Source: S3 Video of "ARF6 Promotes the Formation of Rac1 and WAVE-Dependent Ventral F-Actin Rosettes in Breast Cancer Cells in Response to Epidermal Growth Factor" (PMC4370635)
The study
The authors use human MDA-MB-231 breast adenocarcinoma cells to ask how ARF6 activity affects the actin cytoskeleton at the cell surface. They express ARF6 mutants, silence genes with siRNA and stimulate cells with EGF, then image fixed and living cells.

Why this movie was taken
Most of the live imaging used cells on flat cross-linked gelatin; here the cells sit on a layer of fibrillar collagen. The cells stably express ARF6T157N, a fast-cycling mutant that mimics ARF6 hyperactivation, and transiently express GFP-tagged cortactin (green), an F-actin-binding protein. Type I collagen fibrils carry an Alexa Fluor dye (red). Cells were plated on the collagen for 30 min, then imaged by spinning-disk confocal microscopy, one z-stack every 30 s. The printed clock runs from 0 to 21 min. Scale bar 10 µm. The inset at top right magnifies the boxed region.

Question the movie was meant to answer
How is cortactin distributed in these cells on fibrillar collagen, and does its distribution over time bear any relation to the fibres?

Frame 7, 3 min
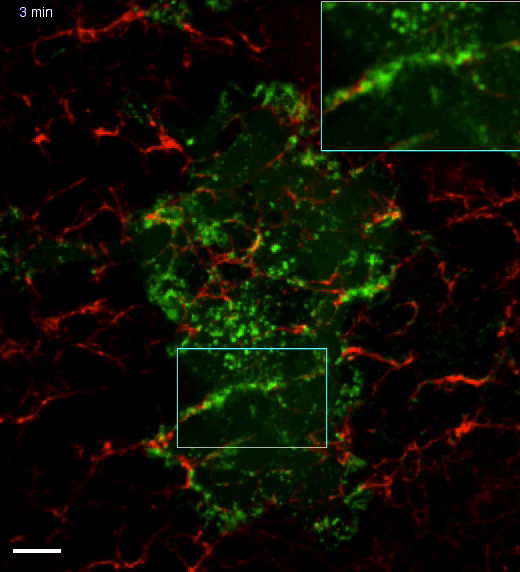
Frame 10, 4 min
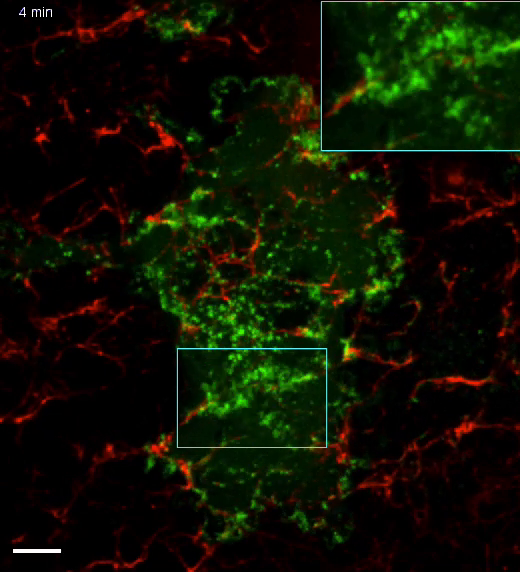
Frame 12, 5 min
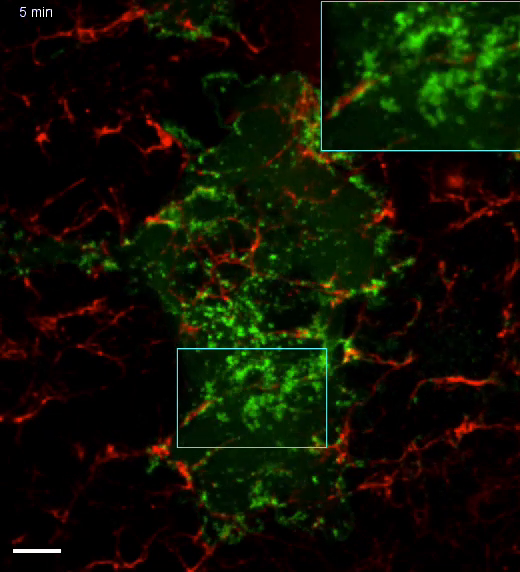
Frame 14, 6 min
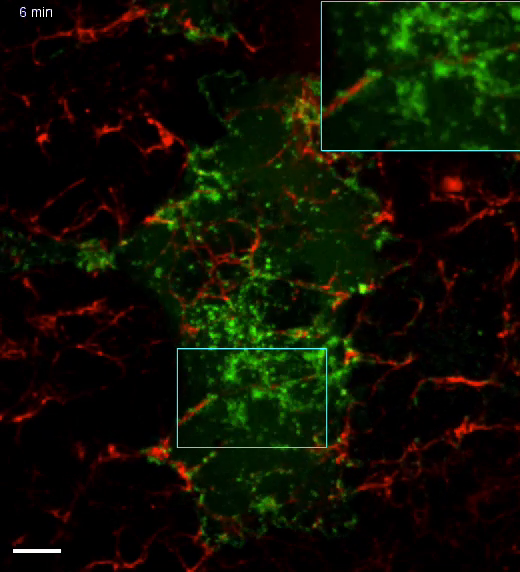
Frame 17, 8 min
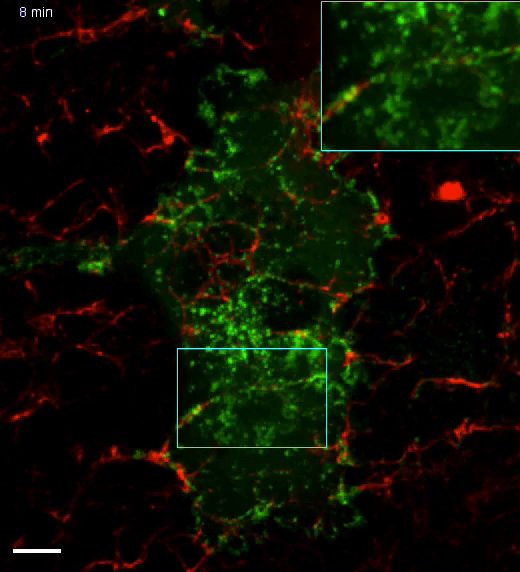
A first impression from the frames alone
Separate collagen contacts load cortactin at similar times, hinting at a shared rhythm of about 7 min. The notes call the contacts unsynchronised. Lined up by clock time, the boxed fibril (about 3-4, 10 and 17-18 min), central curved fibril (about 3, 9-10 and apparently 17-18 min) and right-hand knot (about 2-3, 9-10 and 15-16 min) peak close together, especially in the first two rounds, although they lie many micrometres apart. The rim fibril (about 11 min) and interlobe bundle (about 13 min) are clearly out of phase, so any coupling is partial. A common refractory period, a cell-wide signal (lipid, calcium, membrane tension or ARF6/Rac cycling) or chance could produce this. With three rounds at most, chance is a serious rival.

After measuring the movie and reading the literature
Collagen contacts flash repeatedly, but not in step
In one movie, three collagen contacts gather the actin-binding protein cortactin at nearly the same times, but 24 contacts picked out from the collagen alone show no shared beat, so the match is most likely chance from choosing contacts by eye.

When these cells sit on collagen, cortactin gathers along a fibre, swells into a band and breaks outward. The first reader noticed three contacts tens of micrometres apart doing this at similar times and suggested a shared beat of about 7 min.

Stated first: coupling limited to a few contacts was not power-tested, and single cells could not be segmented without a membrane marker. Everything on collagen rests on one movie.

The timing is there. After subtracting red bleed-through, the left end of the boxed fibril peaks at about 3, 10 and 18 min, the central curved fibril at 3, 9.5-10 and about 18, and the knot at 3, 10 and 15.5-16. The boxed fibril as a whole peaks at 4 and 10.5 min. Two rounds agree; the third does not. Drift, repeated frames and brightness changes do not explain this.

A beat shared across contacts does not follow. I segmented 24 contacts from the collagen channel alone. Their mean correlation beyond 8 µm is -0.031 with a null spread of 0.019; the same test finds an injected rhythm shared by all contacts in 27 of 30 trials at 10% of variance, but only 15 of 30 at 5%. All 18 alternative settings agree. Correlation is strong within 5 µm and gone by about 10 µm. Chance alignment is easy: with random phases, three of five contacts fall within 1 min 40% of the time, and three of ten almost always. A count of peaks in the reader's windows, 1 of 24 against 1.3 expected, agrees but is insensitive.

Some measurements lean the other way. Three pre-chosen contacts would align this well only 2-6% of the time; a few pairs correlate (0.68, 0.52); distant contacts in the same lobe are slightly more alike than across lobes, post hoc; and S2 Video on gelatin has long-range correlation of 0.2, possibly from brightness or focus. Weak or partial coupling therefore stays open.

What may survive is local recurrence. At 8-9 min fibre traces are more self-similar than noise with memory (p 0.004, uncorrected) and than matched off-fibre lines, but there is no clear positive peak, it varies with settings, and two gelatin movies show no such excess.

The paper describes and plots one wave from the boxed fibril. Nearest known: podosomes cycling every 5-8 min with coordination that fades with distance, and asynchronous Arp2/3 cycles in mast cells. Independent local cycles fit both; the cause here is untested.

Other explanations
Movie-wide or cell-wide pacemaker (lipid, calcium, tension, ARF6/Rac): 3%. For: rounds 1-2 of 3 contacts; off-topic S2 gelatin r 0.197. Against: 24-contact null with power; central vs interlobe r -0.84.
Coupling of a few contacts, or within one cell: 8%. For: boxed-horizontal r 0.68, central-r440 0.52 among 45 pairs; at 20-35 µm, within-lobe r 0.042 vs between-lobe -0.121 (59 and 32 pairs, post hoc). Against: all far pairs, within -0.017 vs between -0.046; at 8-20 µm -0.044 vs -0.070 (46 and 9 pairs). Not excluded.
Focus, exposure or bleaching artefact: 2%. It should brighten contacts together; none seen.
A preferred local re-firing interval without coupling (sub-question inside the best explanation): about 50%. For: cluster autocorrelation at 8 and 9 min -0.01 and 0.02 against AR(1) null -0.24 and -0.20 (p 0.004 each, two of six lags tested, no multiple-test correction) and against matched off-fibre lines -0.24 and -0.19. Against: no clear positive peak; at 7 min -0.14; interval CV not significantly tighter than AR(1) (0.34 vs 0.39, p 0.075) and AR(1) alone gives a 6.5 min median against 7.5 observed; strength changes with threshold and detrending, and interior contacts are often weaker.

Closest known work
Nearest, PMC10202956 (opened): dendritic-cell podosomes oscillate with a 5-8 min mean period and become uncorrelated with distance. Same: minutes-scale cycling, local coordination. Differs: immune podosome clusters, no collagen fibres, no ARF6 mutant.
PMC11378572 (opened): mast-cell Arp2/3 puncta cycle recurrently and asynchronously at different locations. Differs: much faster periods, no collagen.
PMC9092214 (opened): collagen-sized nanoridges guide actin waves in neutrophil-like cells. Differs: no recurrence timing per ridge seen in the passages read.
PMC3206032 (opened, a check, two short passages): ventral F-actin waves with integrin adhesion.
PMC4370635 (source, opened): one fibre-associated wave.
PMC6413885, PMC12380181: abstracts only.
Left as new: nothing for synchrony; at most an uncertain, single-movie hint that collagen contacts re-fire.

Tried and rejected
Ten hand-drawn contacts: all-pairs mean r -0.025, p 0.65. Lagged correlation: boxed-knot 0.71 and central-knot 0.70 at lags of 5.5-6 min, about one recurrence away, so not zero-lag coupling; boxed-central best at 1 min, r 0.39. Off-fibre tiles: 0.015 to -0.031 beyond 15 µm; 40 sets of matched off-fibre lines 0.007 ± 0.019. The p of about 0.99 could be read as anti-synchrony; not claimed, because shared normalisation or neighbour dependence was not excluded. Off-fibre tiles gave no recurrence excess at 5-7 min and small ones elsewhere within noise. Gelatin recurrence: S1 and S2 lie below their AR(1) nulls at 6-10 min, with only 19 and 28 frames.

